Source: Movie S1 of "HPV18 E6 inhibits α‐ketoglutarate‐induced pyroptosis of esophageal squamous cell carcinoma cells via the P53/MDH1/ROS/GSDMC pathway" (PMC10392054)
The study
The authors treat human esophageal squamous carcinoma and cervical cancer cell lines, some HPV-positive and some HPV-negative, with alpha-ketoglutarate (AKG), a metabolite of the tricarboxylic acid cycle. They study how the cells respond and whether the HPV oncoproteins E6 and E7 affect that response. AKG itself does not cross the cell membrane, so they add dimethyl-AKG (DM-AKG), which is hydrolysed to AKG inside the cell.

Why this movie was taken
It follows the appearance of cultured KYSE150 cells, an HPV-negative human esophageal squamous carcinoma line, under AKG treatment. It is a single-panel, label-free, greyscale transmitted-light time-lapse with no fluorescent marker; a CytoSMART logo is printed on the frames. Scale bar 200 µm. The DM-AKG dose, the frame interval and the total duration are not stated for this movie, and no clock is printed. The file has 214 frames, but only about 22 are distinct. No untreated control is shown.

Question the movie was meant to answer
Does the appearance of KYSE150 cells change during exposure to DM-AKG, and if so, how and in which cells?

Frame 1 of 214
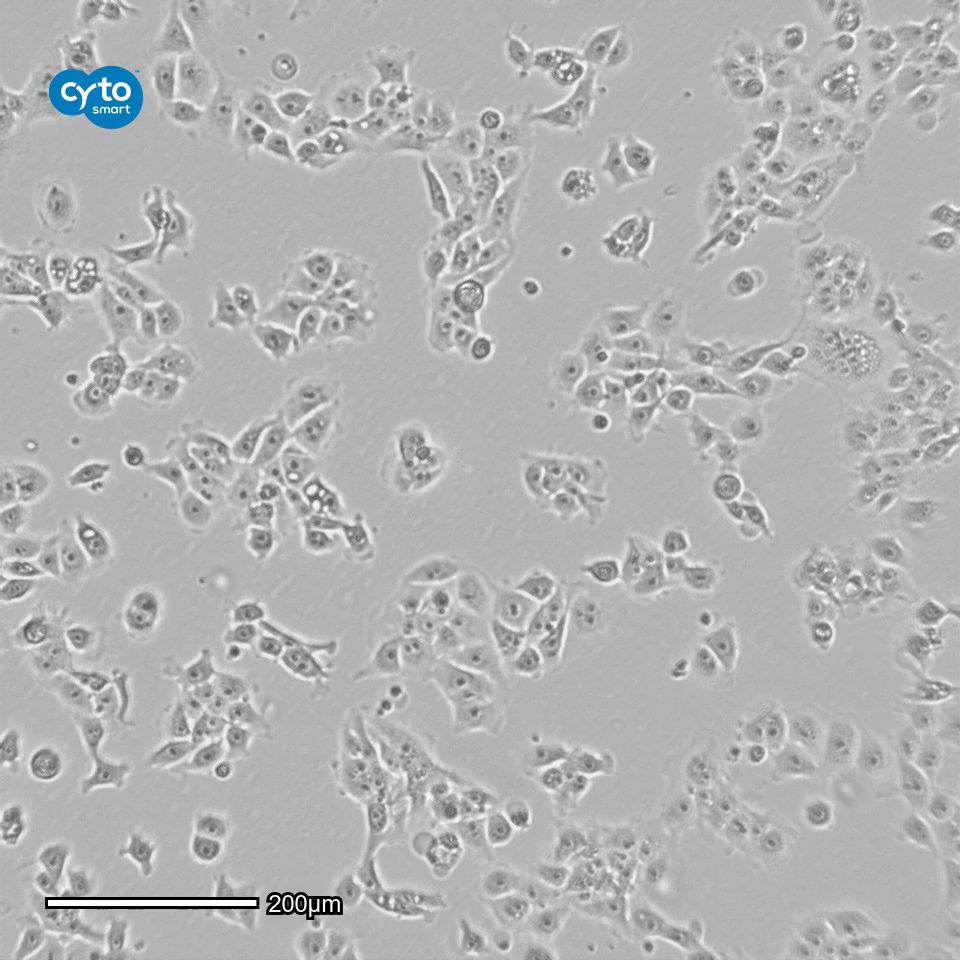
KYSE150 cells are squamous carcinoma cells that keep part of their epithelial habit: they grip the substrate, adhere to neighbours and grow as islands. Here most are flat and polygonal or spindle-shaped, with thin ruffled margins and nuclei containing dark nucleoli, which fits metabolically active cells whose membranes and attachments are largely intact. The culture is subconfluent, so cells at island edges have free space to spread into.

The experiment loads these cells with AKG through its permeable ester. AKG normally feeds the TCA cycle, exchanges with glutamate and serves as co-substrate for dioxygenases that regulate chromatin and hypoxia signalling. In HeLa and several other cancer lines, 15 mM DM-AKG caused swelling, large blebs and membrane rupture, while other lines were insensitive (PMC8410789). Swelling, blebbing, shrinkage or detachment are therefore the changes to look for.

The starting population is already mixed. A few cells hold large clear vacuoles, and some broad bodies with many nuclei or vesicles may be multinucleate. A few others, including a rounded vesicle-rich cell and cells at the edge of one large island, already carry pale, smooth, balloon-like blebs, so some membrane has separated from its cortex before the movie starts. Scattered rounded cells could be entering mitosis or detaching, and small dark spheres are probably dead cells or fragments. Because the time since drug addition is unknown, these features are the baseline for this movie, not evidence of an AKG effect.

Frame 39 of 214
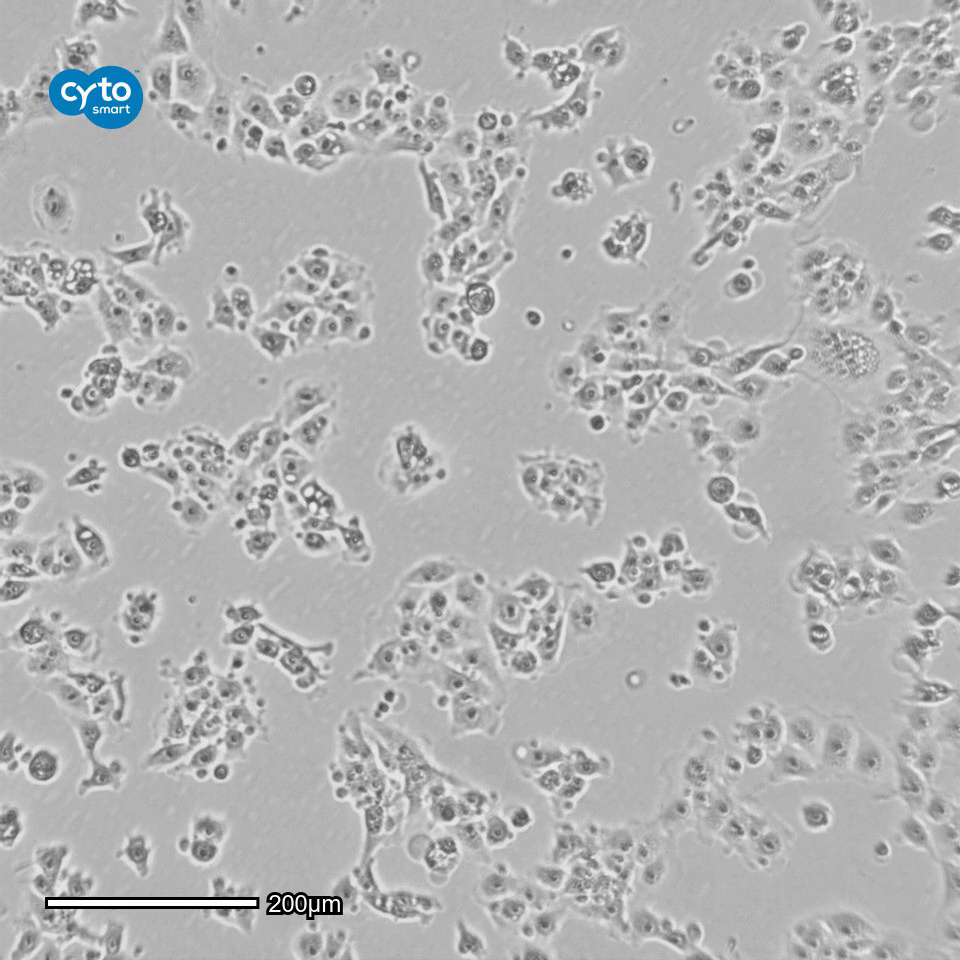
KYSE150 cells are now blebbing across many islands, the first clear change from baseline. Rounded knobs swell from cell margins and junctions; an oval isolated cell that was smooth at first shows small protrusions before carrying several distinct blebs. Few cells bleb early, and most blebs appear late in the interval.

Blebs usually form where the plasma membrane detaches from a weakened or contracting actin cortex and internal pressure pushes cytoplasm outward. The new blebs are small and dense, and most cell bodies stay attached with visible nucleoli, so cytoplasm is probably still retained and widespread lysis is not evident. The few cells that began with pale balloons follow a different course: some of those balloons, as at the edge of one large island, grow wider while staying pale, which fits fluid-filled membrane and suggests these cells were further along from the start. Early lytic death, apoptosis or sublethal stress could all look like this, and without a control the trigger cannot be assigned to AKG.

The response is uneven: the giant vesicle-filled cell and the broad, flat cells in the sheet beside it change little. Several rounded cells persist without visibly dividing, which weakens the mitotic reading for them.

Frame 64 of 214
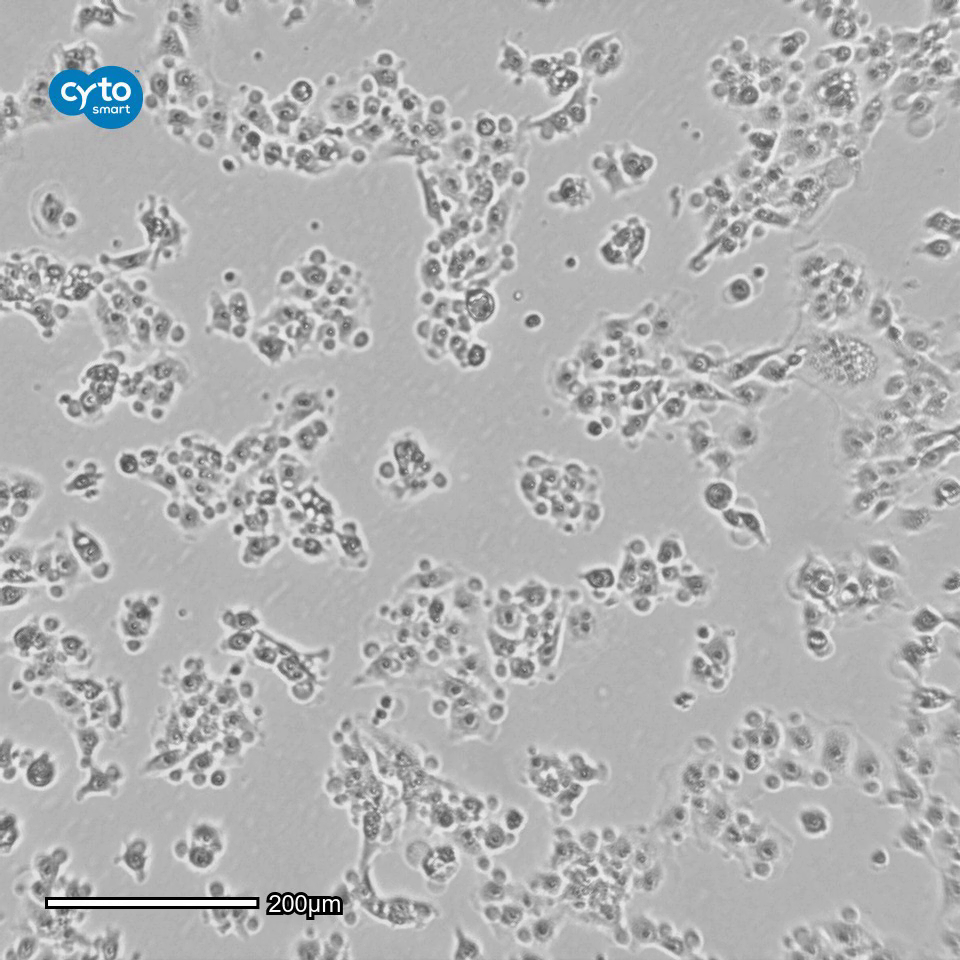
KYSE150 cells are now inflating the blebs they already had, as well as making new ones. The isolated vacuole-bearing cell grows a knob at one end that is larger at each time point, from about 7 to 14 µm across, and the oval isolated cell's small protrusions become smooth spheres. Motile or mitotic blebs usually retract within minutes as actin and myosin rebuild a cortex beneath them. Those I can follow persist and enlarge instead, so cortical repair is probably failing while fluid enters or is pushed into them, though cycles between sampled frames could be missed.

Islands also lose spread margin: a compact island trades its spiky edge for a ring of rounded protrusions, suggesting weakened edge adhesion or actin support. Most cells hold their positions, and many nucleoli remain visible. Larger blebs are often paler than cell bodies, consistent with swelling, but sudden rupture is not shown.

Blebbing has spread to some flat cells that earlier looked resistant, including a lone one, so in those cells onset was only delayed. The giant vesicle-filled cell and the sheet of flat cells next to it still change little, so part of the population may be slower or less sensitive.

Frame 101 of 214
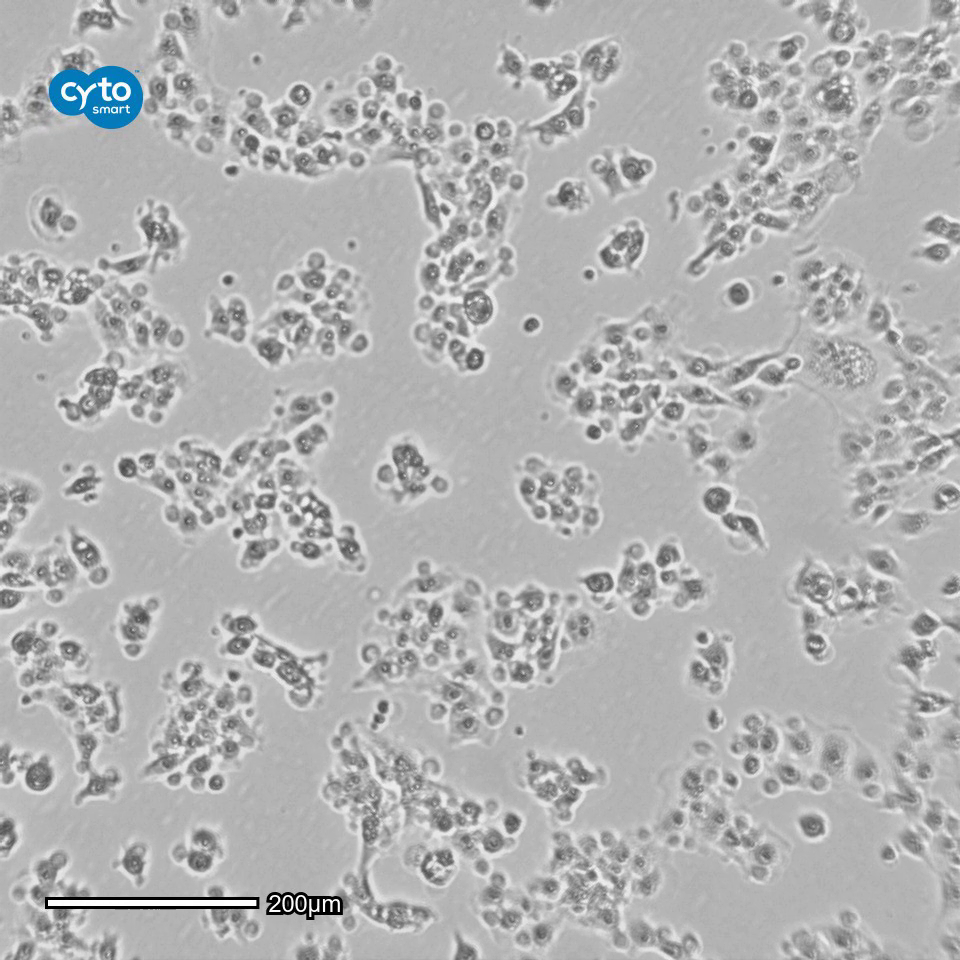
KYSE150 cells are slowing their shape change, but their blebs are becoming steadily paler. About half of the blebs I can follow still widen a little, including the vacuole-bearing cell's knob, while the rest hold their size and the compact island keeps its ring of protrusions. Interior contrast against the medium falls by roughly a quarter and most blebs pale, whereas compact dark bodies in the same field keep theirs. The blebs are therefore probably losing density, partly as incoming water dilutes their contents and perhaps as cytosol leaks out.

Many nucleoli that were dark now appear as bright points inside darker bodies. This probably reflects cells becoming thicker and rounder, and possibly nuclear condensation, though a slight focus change may contribute; it means a visible nucleolus no longer argues for a healthy cell. With no clear retraction, respreading or division, cortical repair and motility are probably stalled, perhaps because ATP or actomyosin function is failing. Persistent blebs fit classical apoptosis less well, since its blebs usually cycle and break into fragments, but the sampling could miss fast cycles.

Beside the vesicle-rich cell, a balloon present since the start has turned stippled but keeps its outline, while a smaller one on the same cell has thinned almost to nothing. Their membranes may be failing. Most cell bodies remain attached, so wholesale lysis is not shown, and subtle leakage would need a dye to detect.

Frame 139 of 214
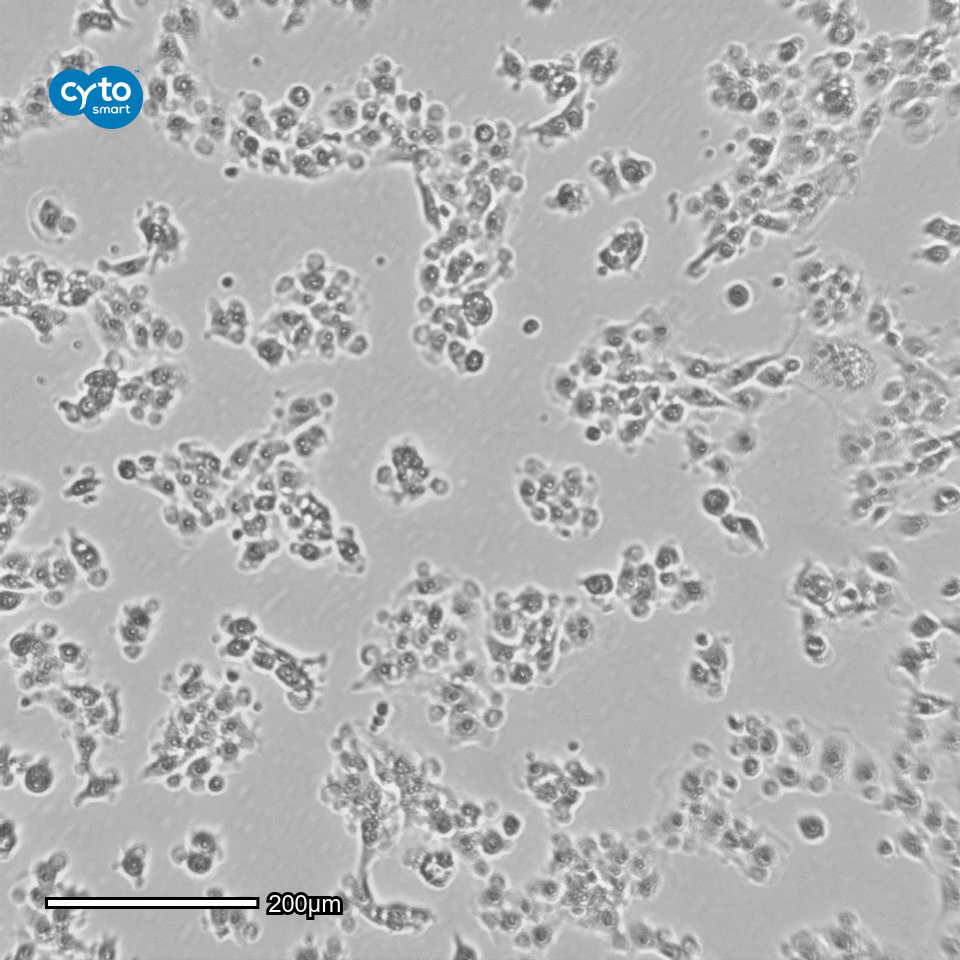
KYSE150 cells now appear arrested: over this interval I see no convincing retraction, respreading, migration or division, and very little new blebbing. The elongated vacuole-bearing cell keeps its terminal knob, the compact islands keep their rings of protrusions, and the giant vesicle-filled cell is still intact. The slowing seen earlier has therefore become a plateau in shape.

The blebs are not unchanged, however. About two thirds of those I can follow become paler while their typical size stays the same, which dilution by swelling alone does not explain; slow loss of cytosol through a leaky membrane is the likelier reading. Beside the vesicle-rich cell, the stippled balloon loses its smooth outline and shrinks to a granular clump, the clearest collapse of a bleb so far, and its smaller companion is gone.

Live carcinoma cells normally keep ruffling and remodelling their edges, so stillness across blebbed cells and even the less-blebbed spindle cells suggests that actin turnover has stopped, probably because ATP has run out or the cells have already died. The lack of fragmentation still argues against typical late apoptosis. Swollen necrotic cells can stay attached as fixed-looking remnants, so attachment does not prove viability; a membrane-impermeant dye would test it.

A few small spheres shift or disappear between islands, probably loose fragments drifting rather than cells moving.

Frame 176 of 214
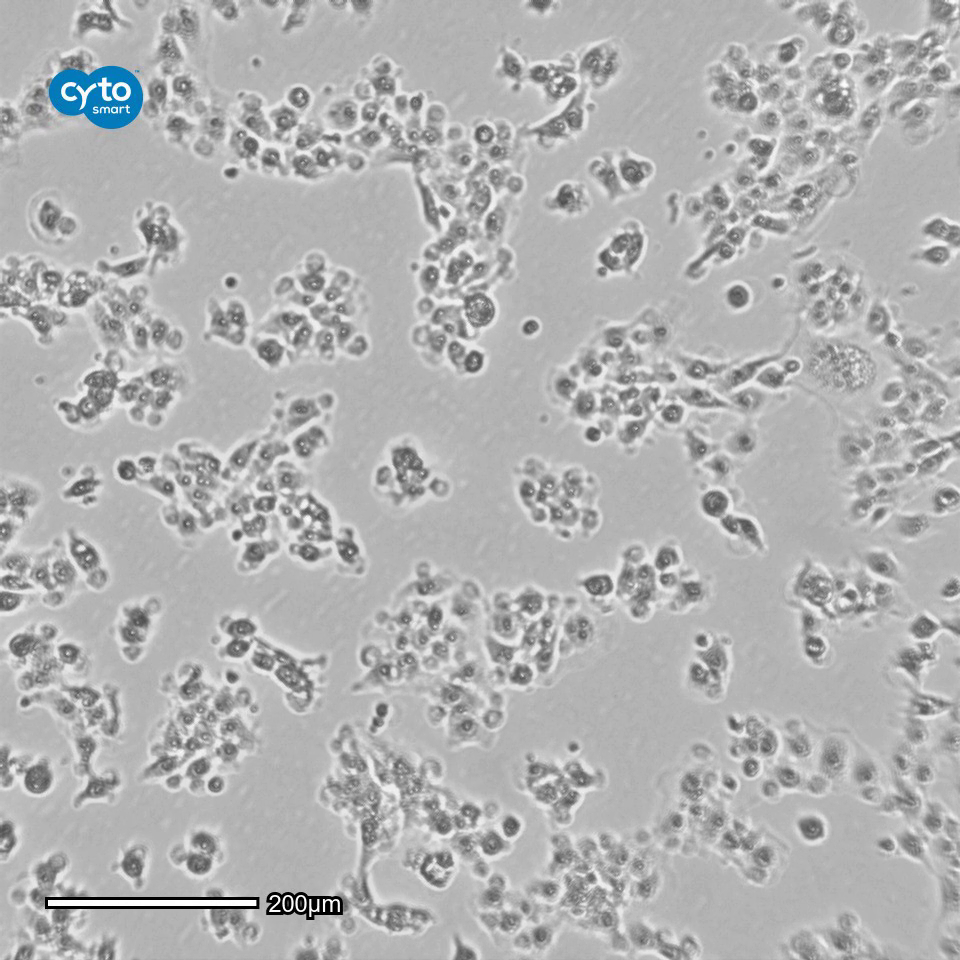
KYSE150 cells remain arrested, with no visible recovery and only slow further loss of bleb density. Most blebs keep their size and position on the vacuole-bearing cell, the isolated clusters and the island edges, and even slender processes between cells neither extend nor retract. The displacements I can confirm are among small loose spheres between islands, which fits passive drift.

Paling continues but is slower than before, with fewer than half of the blebs getting fainter. On the oval isolated cell, one of the first blebs to form has thinned to a pale ring while its neighbour stays denser, so membranes of a single cell are failing at different rates. Slow leakage of contents through a membrane that keeps its shape would explain this better than active retraction.

The continued plateau strengthens the view that cortical repair and motility have failed throughout most of the population, most likely because the cells are dead or nearly so. It also shows that the blebbed cells are not progressing to fragmentation or mass detachment. Residual adhesions and cytoskeleton probably hold them in place, so their dark contents cannot be read as proof of intact membranes.

The giant vesicle-filled cell still lacks obvious blebs, but it shows no activity either; it may have escaped the shape change without surviving. Dye uptake or recovery after washout would separate death from deep arrest, and an untreated control is needed to attribute either to AKG.

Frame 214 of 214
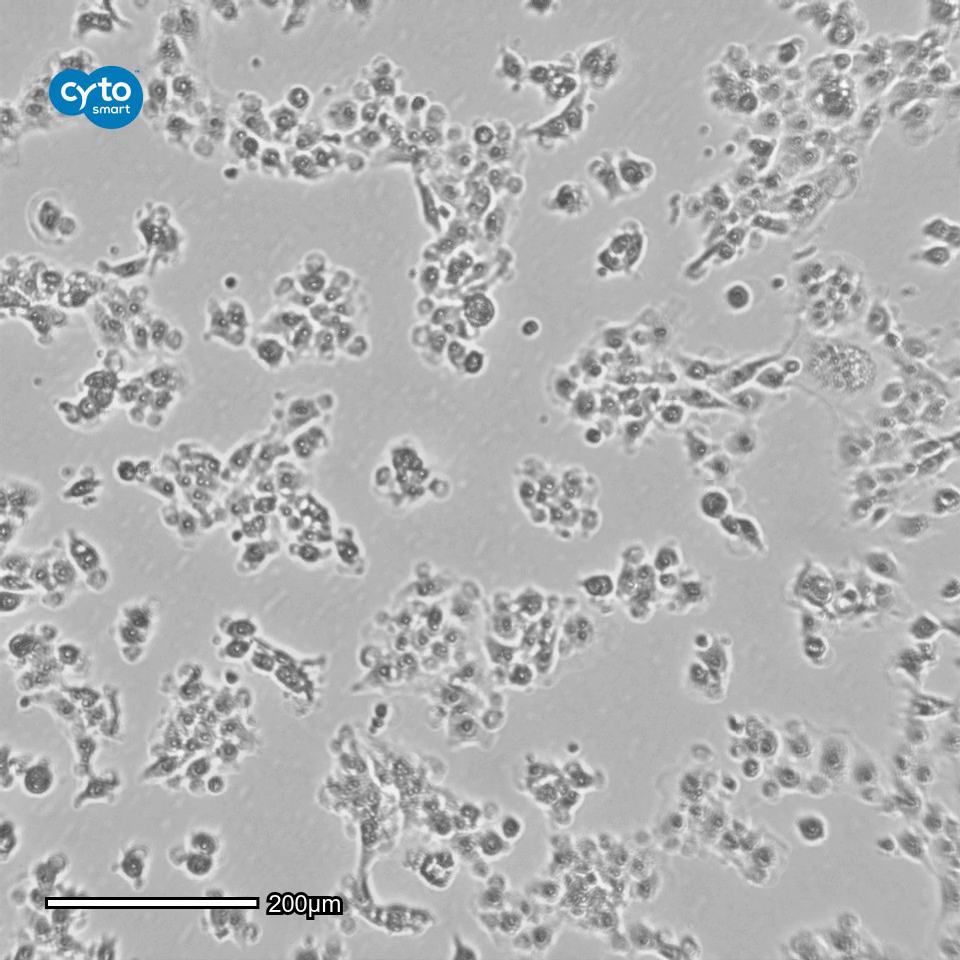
KYSE150 cells end the movie still arrested, but a few swollen blebs give way. At the end of a narrow, elongated cluster, a large pale bleb keeps its rounded outline at first, then fades within a single step to a faint, ragged remnant while the dark cell bodies beside it stay sharp. That favours rupture or deflation of a thin, fluid-filled membrane over a focus shift, although leakage itself is not visible. The pale ring on the oval isolated cell also fades almost completely, and at the very end a dense, patterned body lodged beside a dark rounded cell breaks into coarse granules. Slow local loss of membrane integrity therefore probably continues in a culture whose overall shape has stopped changing.

Elsewhere, the vacuole-bearing cell keeps its knob, islands keep their rings of blebs, and no cell respreads or divides. Across the movie, the KYSE150 cells blebbed, swelled and stopped moving, while their blebs gradually lost density, with little detachment or fragmentation. This sequence resembles lytic, necrosis-like death more than classical apoptosis, but membrane permeability and the role of AKG remain untested here.

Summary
KYSE150 cells stay flat by balancing membrane tension, internal pressure, adhesion and an ATP-dependent actomyosin cortex. At frame 1 most are spread in islands, with ruffled margins and dark nucleoli, though a few already look vacuolated or dead or carry pale balloon-like blebs. By frame 39 many bleb, and by frame 64 blebs have multiplied and enlarged while islands exchange spread edges for rings of spheres. The cortex is probably detaching from the membrane faster than it can be repaired, as fluid enters or is pushed into blebs. By frame 101 growth has largely slowed, and from about frame 139 to 214 the population is nearly motionless, with no clear respreading or division. The blebs keep changing in one respect: from frame 64 to 214 their contrast falls by roughly 40%, and paling continues after their typical size has levelled off, while compact dark bodies keep their contrast. Slow loss of cytosol probably explains this, and a few pale blebs collapse outright. Most bodies stay attached and few fragment, so failure of energy supply and membrane integrity is more likely than classical apoptosis, but neither was measured. Real times are unknown.

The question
Yes, appearance changes strongly, but the movie answers only partly. Between frames 1 and 64, many cells in islands and many isolated cells lose spread margins and acquire swollen, persistent blebs; frames 101, 176 and 214 show that they do not recover. The change is uneven: the giant vesicle-filled cell, the sheet of flat cells beside it and some spindle cells bleb little. Timing in the treatment is unclear because drug addition is not shown. Without an untreated culture, AKG cannot be separated from solvent, ester or imaging stress. The sequence resembles the swelling and large blebs reported for DM-AKG-treated HeLa cells, where lysis depended on caspase-8 and gasdermin C (PMC8410789). Label-free images cannot prove death or its pathway here, and HPV dependence cannot be judged from one line.

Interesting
1. The giant vesicle-filled cell keeps its outline, and the flat cells in the sheet next to it also bleb little, while islands elsewhere bleb heavily. Cell size may therefore matter less than flatness, a stiffer cortex or local conditions. The regional difference is clear, but it rests on few cells and may not mean survival. Test: membrane-impermeant dye, nuclear staining and single-cell tracking by size and spread area.

2. Blebs inflate, stay in place, then pale at nearly constant size while bodies remain attached. This could reflect membrane pores that let cytosol escape after ATP loss or gasdermin activation. I am confident of the arrest and the paling, unsure of their cause. Test: ATP sensor, dye uptake and LDH release with the movie, caspase and gasdermin inhibition, and washout, since blebbed neuronal cells can recover once a stressor is removed (PMC10329692).

3. A large rounded body in the central upper island has a sharp ring and fine granular contents at frame 1, shows a clear crescent inside the ring by frame 39, and turns coarsely granular between about frames 76 and 214 as the crescent closes. It could be an engulfed cell shrinking and breaking down, or a vacuole losing its contents; confidence is low, since focus could contribute. Test: membrane and lysosome markers with confocal z-stacks.

